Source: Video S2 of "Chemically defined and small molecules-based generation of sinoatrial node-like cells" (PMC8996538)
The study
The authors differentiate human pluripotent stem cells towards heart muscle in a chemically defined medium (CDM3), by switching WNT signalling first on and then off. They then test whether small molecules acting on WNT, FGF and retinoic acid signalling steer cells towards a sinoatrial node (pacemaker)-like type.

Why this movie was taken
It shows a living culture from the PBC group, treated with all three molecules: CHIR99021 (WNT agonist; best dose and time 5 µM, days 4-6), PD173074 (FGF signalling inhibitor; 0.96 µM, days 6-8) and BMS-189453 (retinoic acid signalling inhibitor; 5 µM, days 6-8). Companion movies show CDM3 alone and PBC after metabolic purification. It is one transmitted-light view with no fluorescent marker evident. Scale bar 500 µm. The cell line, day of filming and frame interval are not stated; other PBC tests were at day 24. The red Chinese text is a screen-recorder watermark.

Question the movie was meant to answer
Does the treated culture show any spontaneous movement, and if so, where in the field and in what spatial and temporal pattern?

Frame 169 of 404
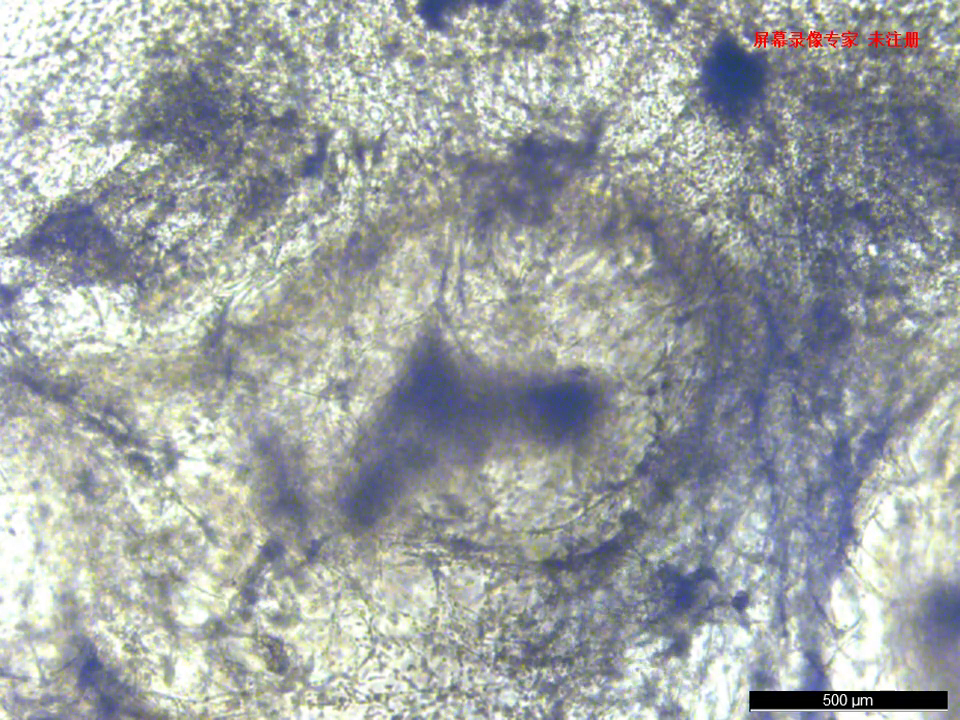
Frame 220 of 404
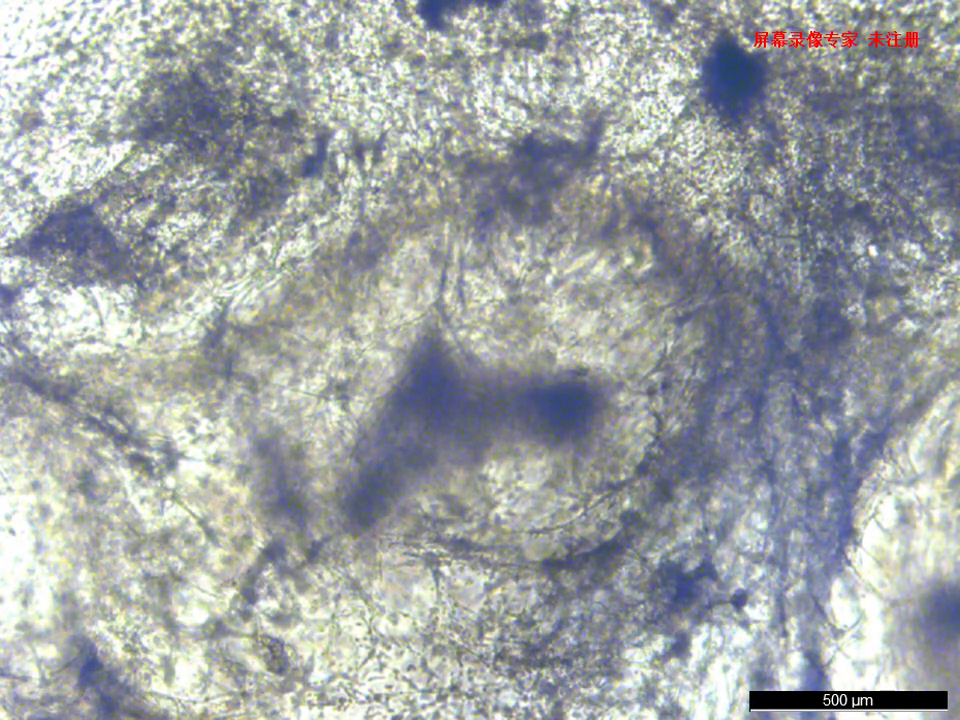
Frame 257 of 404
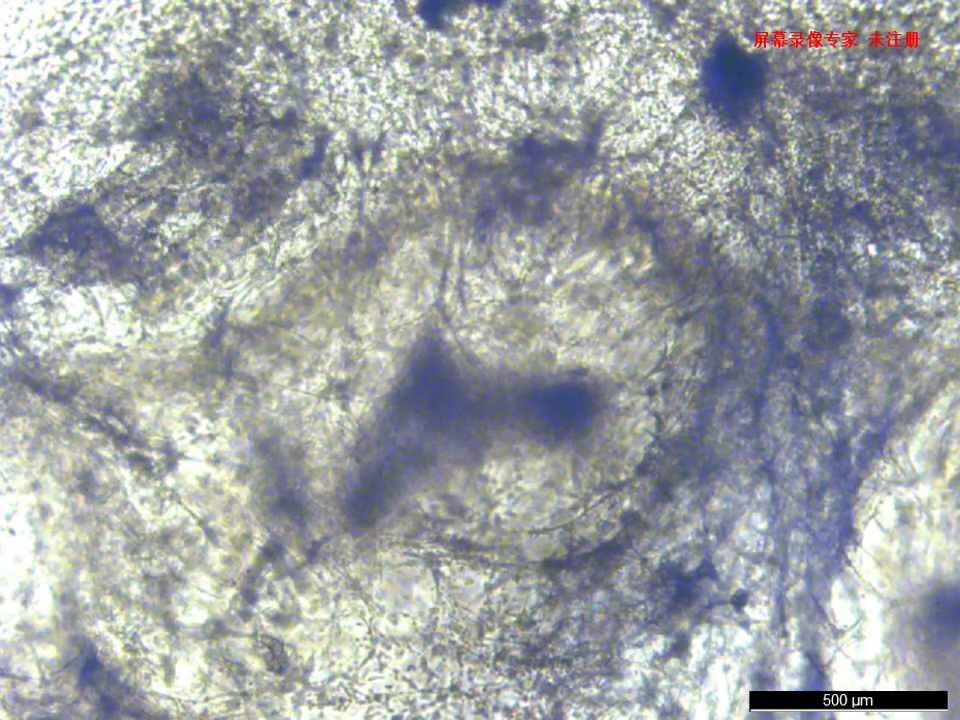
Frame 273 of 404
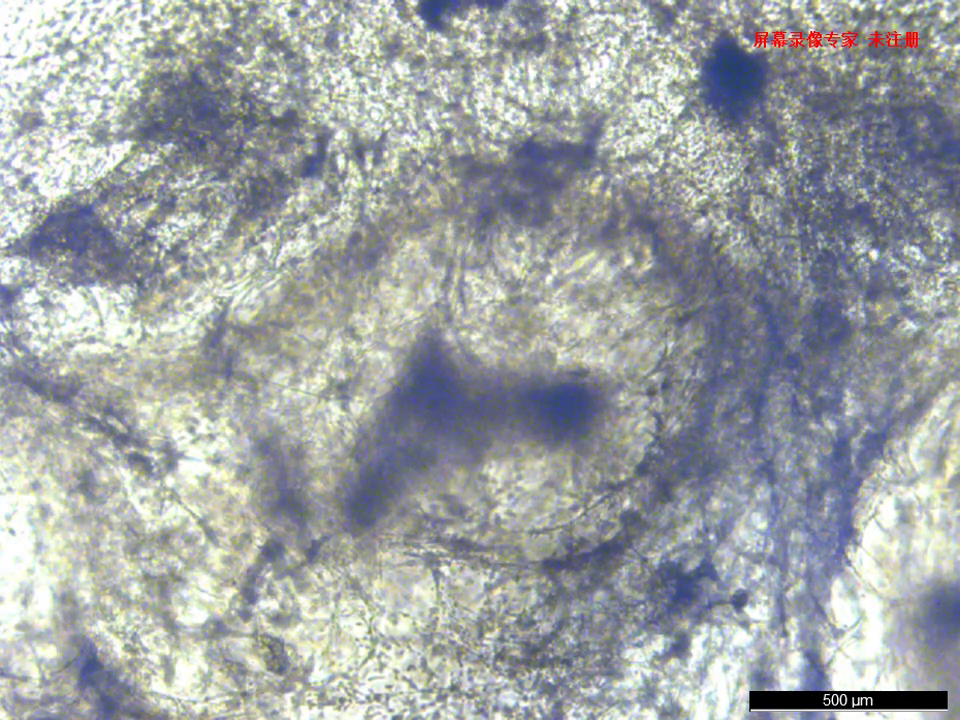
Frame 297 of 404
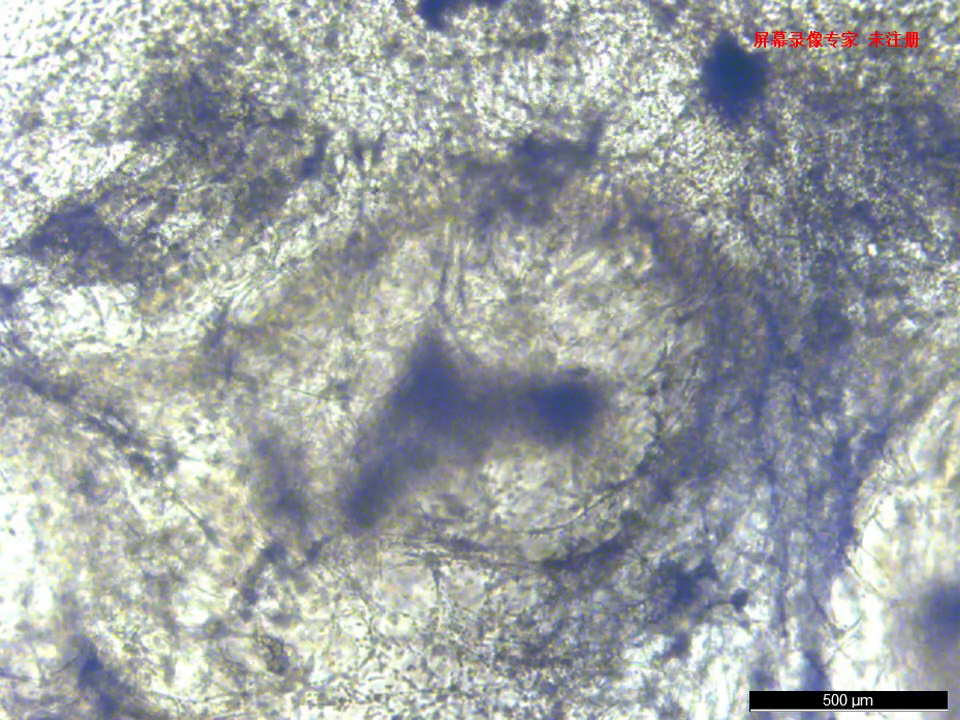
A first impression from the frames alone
Band-to-field delay lengthens over successive beats and then a beat is dropped, as in Wenckebach conduction. Three runs in the noted times look alike. Band beats at 120, 130 and 140 are followed by field beats after about 1, 2 and 4 frames, and 150 has none. Those at 161, 170 and 181 are followed after about 1, 3 and 4, and 191 has none. Those at 303 and 313 are followed after 2 and 4, after 1 at 293, and 323 has none. The delay is longer when the field has just beaten: about 1-2 frames after 4-6 frames of rest, and 3-4 after 2-3 frames. Poorly coupled cardiac tissue is known to conduct more slowly when incompletely recovered, and then to fail. One fact does not fit simple refractoriness: band beats 4-5 frames after a field beat are skipped more often (for example 69, 110, 262, 283, 365) than conducted. Hidden partial conduction, or short intrinsic field runs that only start on a band beat, are alternatives.

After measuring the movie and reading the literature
Heart-cell bursts that only mimic Wenckebach block
In one dish of pacemaker-type human heart cells, a patch fires bursts that usually start just after its neighbour beats (14 of 17 bursts), and the delay between them then seems to lengthen until a beat is missed, probably because the patch keeps its own spacing rather than because conduction is tiring.

This single culture holds several separately beating patches: a regular right-edge band (about 10.2 frames per beat), a top-centre field that beats in bursts, an upper-left patch and others. The first reader saw the band-to-field delay lengthen over three runs and then a beat drop, and proposed Wenckebach conduction. The deciding test, electrical mapping with stepped pacing, cannot be run here.

The three runs are in the pixels: delays of 1.6, 2.8, 4.0; 2.1, 2.9, 3.7; and 1.6, 2.7, 4.6 frames, each followed by an unanswered band beat. Blocks agree to about 0.15 frame. But the other two multi-beat runs go 2.2, 1.9, 2.7 and 2.1, 1.9, so steady lengthening is 3 of 5.

Wenckebach conduction is not supported. Inside the three runs the field beats six times per three band beats, whereas Wenckebach gives fewer responses than inputs. In nine in-run cases the delay falls one-for-one with time since the last field beat (slope -0.98 +/- 0.22). Field pairs last 11.06 +/- 0.52 frames (n = 9), longer than the band interval, so the delay drifts. A burst locked only at its first beat gives delays of 1.7, 2.6, 3.5 and a missed fourth beat in 91% of simulations. Recovery time does not separate 11 answered from 13 unanswered band beats (p = 0.77).

Some results go the other way. A recovery curve fits almost as well as fixed spacing (0.52 v 0.50 frame). Field intervals containing a band beat are longer (5.84 v 5.12, p = 0.001), so later band beats may matter. A slope of -1 would also arise if impulses waited for a refractory field. Decremental conduction therefore keeps about 20%.

Band-to-field linkage itself is seen: 14 of 17 run starts fall 0.8-2.3 frames after a band beat, 2.5 expected (p = 0.004). A hidden common driver is not excluded. The upper-left patch is tied to field doublets: a quick second field beat follows in 23 of 23 cases with its beat and 0 of 3 without. Whether it returns an echo is untested in effect: doublet spacing ignores its timing and no direction reversal appeared. A rule that entry depends on its last beat held after frame 85 (p = 0.006) but not over the whole movie (p = 0.064).

The CDM3 and purified PBC movies each show one dominant rhythm, so there is no replicate. The paper reports only 'multi-point pacing', and no figure viewed plots culture beating. Interacting pacemakers in human stem-cell heart cells are known. This is another example, not a demonstration of Wenckebach block.

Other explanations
1. Decremental (Wenckebach) conduction, about 20%. For: 3 of 5 runs; recovery curve fits almost as well (0.52 v 0.50); 14 of 17 run starts follow a band beat; band-containing intervals are longer. Against: twice as many field as band beats inside runs; 2 of 5 runs do not lengthen steadily; recovery does not predict success (p = 0.77 whole movie, 0.38 after frame 85).
2. Band impulse blocked or delayed at a junction left refractory by the upper-left beat, about 15%. For: after frame 85, time since the last upper-left beat is 5.0-5.7 frames in 9 of 9 answered and 3.5-4.8 in 8 of 9 unanswered (p = 0.006; 0.036 without the three shortest recoveries). Against: threshold found after looking; over the whole movie p = 0.064 with 4 of 24 exceptions (7.3, 36.9, 67.8, 108.5).
3. Echo or re-entry as the burst sustainer: compatible with the main explanation, not established; a doublet driving the upper left at 2:1 is equally possible.
4. Hidden common driver instead of band-to-field triggering: not excluded; areas outside the frame cannot be seen.
5. Timing noise: unlikely for the run times (0.15-frame agreement), but delays within about 0.3 frame of each other should not be ranked.

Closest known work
Nearest opened: PMC12900431 (passages): phase response of hiPSC-CM spheroids to optogenetic stimulation, modulated parasystole with conduction delay, bigeminy and N:M locking in patient ECGs. Same: interacting pacemakers giving coupled beats and drifting delays. Differs: stimulated spheroids and patients, not neighbouring spontaneous patches in one dish.
PMC6981137 (passages): human sinoatrial node mapping with competing pacemakers, decremental conduction, exit block and micro-re-entry; adult tissue with sodium-channel block.
PMC8996538 (source; passages): same movie, 'multi-point pacing', no timing.
PMC10915086 (opened, no passage on Wenckebach, exit block or asynchrony).
PMC4452796 (listing only): re-entrant activity in rat monolayers.
Seven searches gave no Wenckebach-like timing between spontaneous patches of a stem-cell heart culture, but the search sees titles and abstracts only. Left as new: one timed example of band-triggered bursts beside a 2:1 patch.

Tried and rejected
Reversed activation on echo beats: not seen (gradient -0.014 first, -0.013 echo frame per block, p = 0.70; third v echo p = 0.73); timing probably too coarse. Run starts locked to left-middle, lower-left or lower-right areas: no (p = 0.19, 0.33, 0.47). Doublet spacing set by upper-left delay: no (p = 0.59). Recovery since the field beat as predictor of block: no. Upper-left threshold over the whole movie: p = 0.064. Second case in Videos S1, S3: none.

